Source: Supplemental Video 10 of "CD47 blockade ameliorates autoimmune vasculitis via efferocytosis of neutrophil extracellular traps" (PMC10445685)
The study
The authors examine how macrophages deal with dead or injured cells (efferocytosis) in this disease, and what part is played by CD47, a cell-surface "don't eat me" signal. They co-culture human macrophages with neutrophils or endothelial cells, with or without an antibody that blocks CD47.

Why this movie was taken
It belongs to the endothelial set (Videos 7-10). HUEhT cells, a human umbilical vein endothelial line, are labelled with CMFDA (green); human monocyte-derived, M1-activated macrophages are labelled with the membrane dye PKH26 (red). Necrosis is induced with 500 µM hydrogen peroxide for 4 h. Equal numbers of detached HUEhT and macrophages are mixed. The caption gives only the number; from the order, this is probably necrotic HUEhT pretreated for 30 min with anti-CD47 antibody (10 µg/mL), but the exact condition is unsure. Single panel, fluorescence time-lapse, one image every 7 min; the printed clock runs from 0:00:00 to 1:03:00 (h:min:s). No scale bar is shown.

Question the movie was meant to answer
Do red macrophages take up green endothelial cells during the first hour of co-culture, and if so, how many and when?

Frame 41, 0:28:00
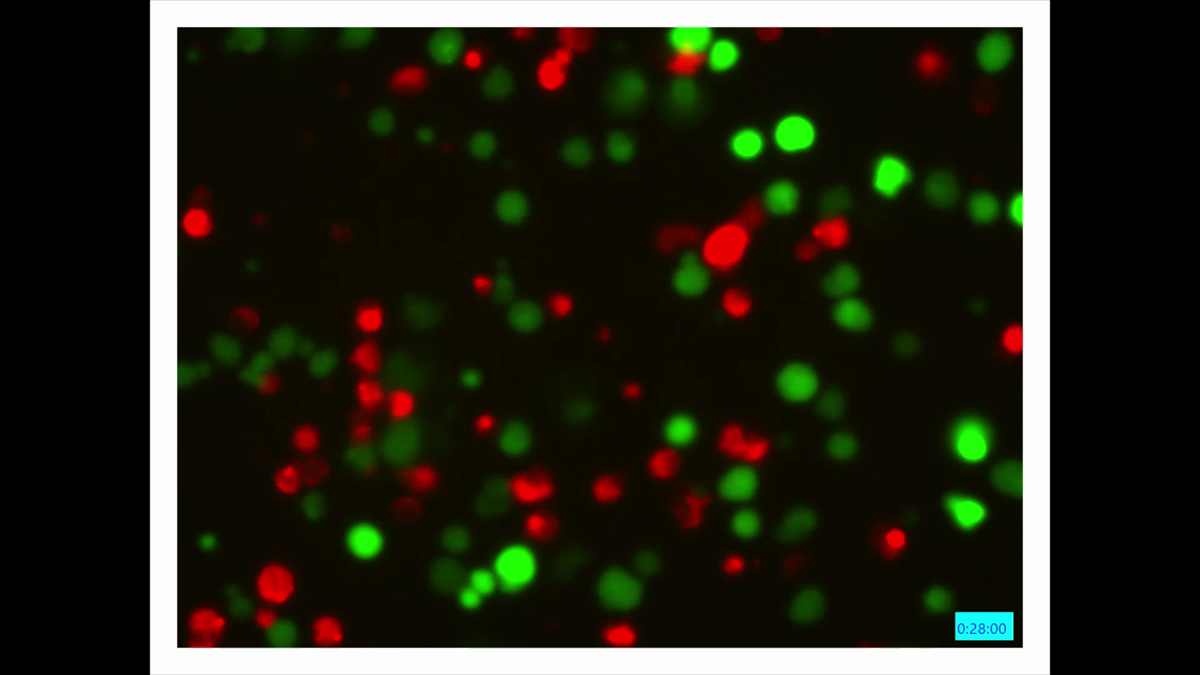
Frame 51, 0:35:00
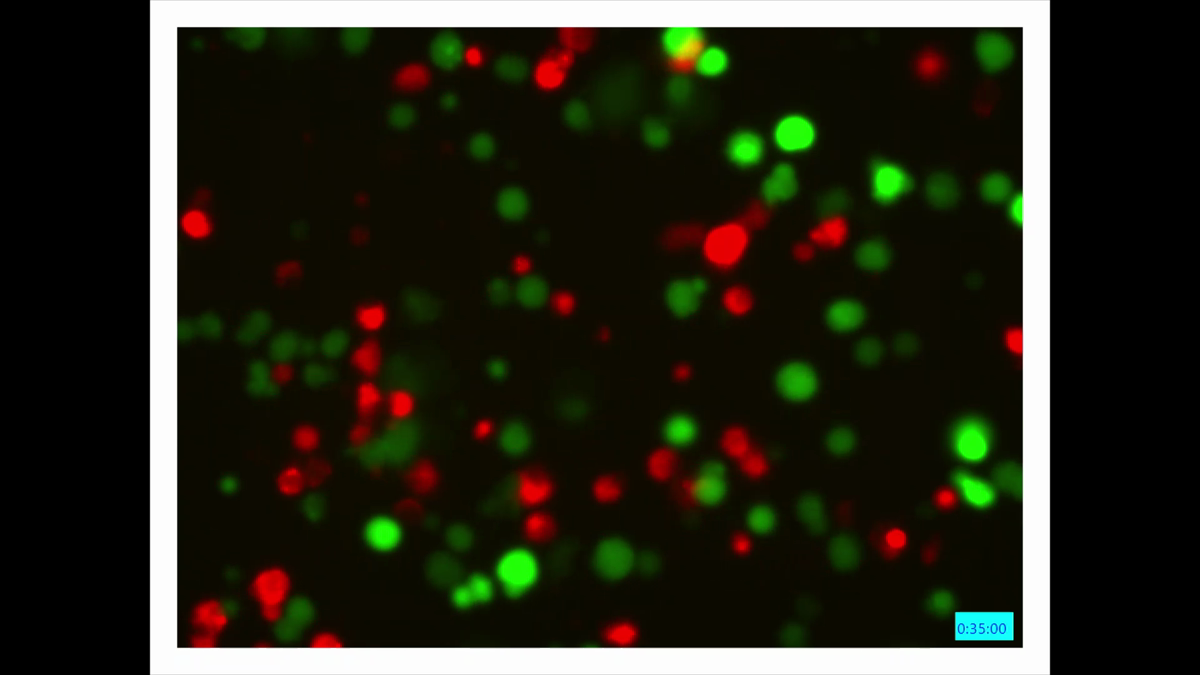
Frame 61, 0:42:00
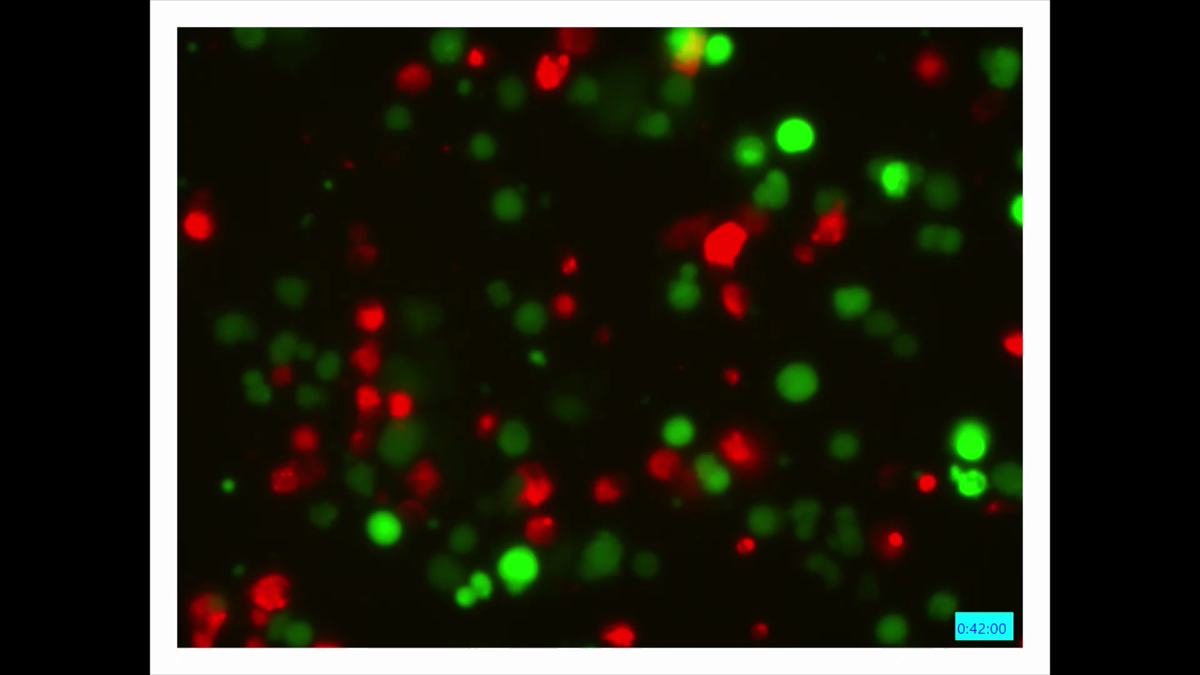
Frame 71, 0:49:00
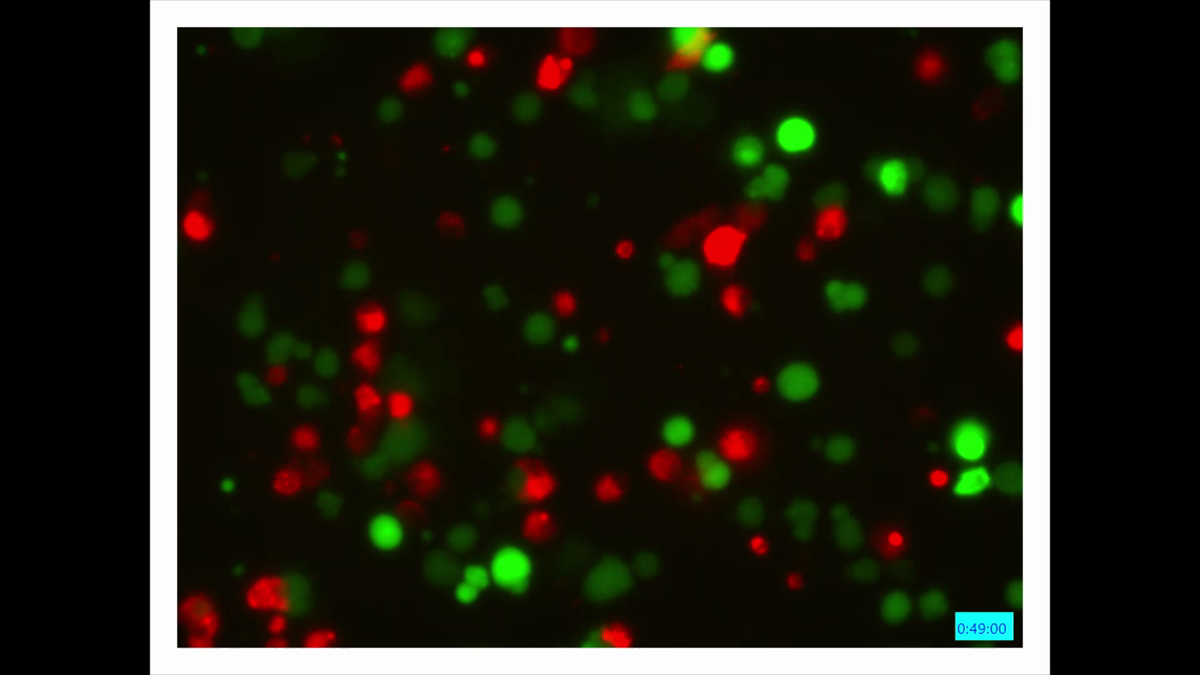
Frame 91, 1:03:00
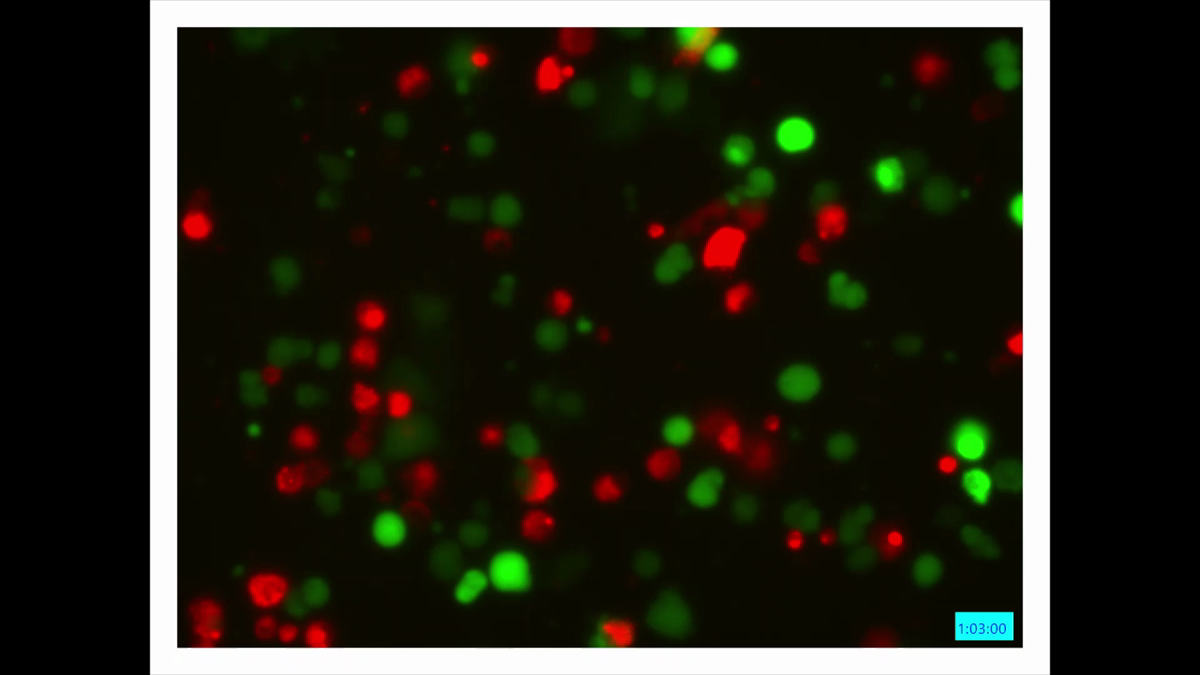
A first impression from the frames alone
A small target passes from contact to overlap to full inclusion, then fades: probable uptake. Seen, per the notes: the target touches the flank at 0:35, half overlaps at 0:42, lies within the PKH26 outline from 0:49, and becomes faint by 1:03. Established knowledge: phagosome acidification quenches fluorescein-type dyes. Inference: a fragment may be engulfed within about 14 min, while no whole endothelial cell is. Target size may therefore limit uptake more than contact does. Depth overlap, bleaching and defocus remain alternatives.

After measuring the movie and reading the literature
Probable engulfment of one dim green body
In one of one macrophage followed here, a dim green body of about 7-10 µm moves inside the cell's outline in about 14 minutes, then travels with it and fades; this is probably one engulfment, but no depth image proves it, and it does not show that target size limits uptake.

What cannot be tested comes first: there is no z information, outside-only stain, actin block or pH-insensitive target dye, so engulfment in the strict sense cannot be proved. The claim kept is narrow: one event in one macrophage of one movie.

The sequence is in the pixels. The movie has ten distinct images seven minutes apart. The body is free at 21 and 28 min, touches the macrophage at 35, is half covered at 42 and lies within the red outline at 49 and 56. At 63 it is at the right rim, so full inclusion does not last to the end.

Is it more than passing overhead? The outline extends towards the body at 35-42 min. Afterwards the body follows a bright spot in the macrophage to within 4.0 px rms; none of 57 free bodies in Video 10, or of 177 in Videos 7-10, does so. Adhesion would give the same co-motion. Against: random shifts of the red map predict about one such overlap in this movie, and in control Video 8 a green body covers a macrophage at 21 min and is beside it again by 35.

The fade is real but its cause is open. The display pushes green down under red. After correction, 17-27% is left from 35 to 63 min, lower than 24 of 24 free dim bodies in Video 10, whose median is 61%; one or two bodies in Video 7 fade as much. Scaling for the host's own red loss narrows the gap, to 22-35%, with 0 or 1 of 24 as low. Acid quenching is therefore possible, not shown.

The size inference is not supported. Of contacting bodies in Video 10, 1 of 5 small and 0 of 20 large entered (P=0.20); pooled, 1 of 22 and 0 of 61 (P=0.27). The target had the median blob scale before contact. The authors' arrowheads also claim uptake of larger bodies.

The source paper plots engulfment counts for this condition but does not mark this pair. Small bodies taken whole and large necrotic cells eaten piece by piece are already discussed in PMC6396166. Nibbling of anti-CD47-labelled cells, size-dependent uptake machinery and green quenching in phagosomes are also in print.

Verdict: a probable ordinary uptake event, about 55% for true engulfment and about 80% for engulfment or firm capture. Confocal z-stacks with an outside-only stain and a pH-insensitive target dye would decide.

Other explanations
1. Surface capture without closure (about 0.25). For: rim position at 63 min; adhesion gives co-motion too. Against: ring share 0.96-1.00 at 49-56 min.
2. Depth overlap only (about 0.2). For: shift null mean 0.97 (range 0-4) against 1 observed; the Video 8 transient overlap. Against: overlap lasts four images and co-motion is 4.0 px rms against 7.4 px or more for 57 free bodies in Video 10.
3. Fade from bleaching, focus or display rather than acid. For: free bodies fall to a median 61%; green is suppressed under red; red 99th percentile drops 200 to 187 at 35-42 min; host integrated red falls 38% against 20% in one neighbour; 1-2 free bodies in Video 7 fade as much. Against: 0 of 24 in Video 10 fade as much before the host scaling.
4. Size limits uptake: not supported. Video 10 contacts: 1 of 5 small entered, 0 of 20 large, Fisher P=0.20; pooled over four movies 1 of 22 against 0 of 61, P=0.27. The target had median blob scale before contact, so 'fragment' is unproven, and 'no whole cell is taken up' conflicts with the authors' arrowheads.

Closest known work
Nearest: PMC6396166 (opened in passages). Macrophages engulf heat- or H2O2-killed thymocytes; its discussion says small L929 apoptotic bodies go into tight phagosomes while large necrotic cells are eaten piece by piece, and invokes target size. Same size idea; differs in cells, no CD47 block, no CMFDA fade in the passages read. Left as new: only one time course in anti-CD47-treated endothelial debris.
PMC10445685 (source, opened): same movie, counts only.
PMC12716991 (opened): anti-CD47-opsonised Jurkat cells are mostly nibbled, whole uptake rare at 1 h; driver is cortical tension.
PMC4634337 (opened): particles of 5 µm or more need PI3K to complete uptake.
PMC11024195 (opened): GFP in corpses quenches in acidic phagosomes, with a red reference that this movie lacks.

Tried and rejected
Tracker for free-to-over-red passage: in Video 10 this event plus a saturated top-edge cluster; Video 9 one track at green about 7, near noise. Short or late red-overlaps not started outside red also exist: bottom centre of Video 10 at 49-63 min (an arrowheaded pair), Video 8 near (760,620) at 21-28 min, and single images in Videos 8 and 9. Power test with pasted bodies in Video 10: 11-16 of 18 found on dim macrophages, only 11-49 of 92 on all, so absence over bright macrophages means little. Red hole at the target: too shallow to prove a vacuole. Neutrophil movies as a quench control: saturated targets and only 2-3 trackable free bodies, unusable.

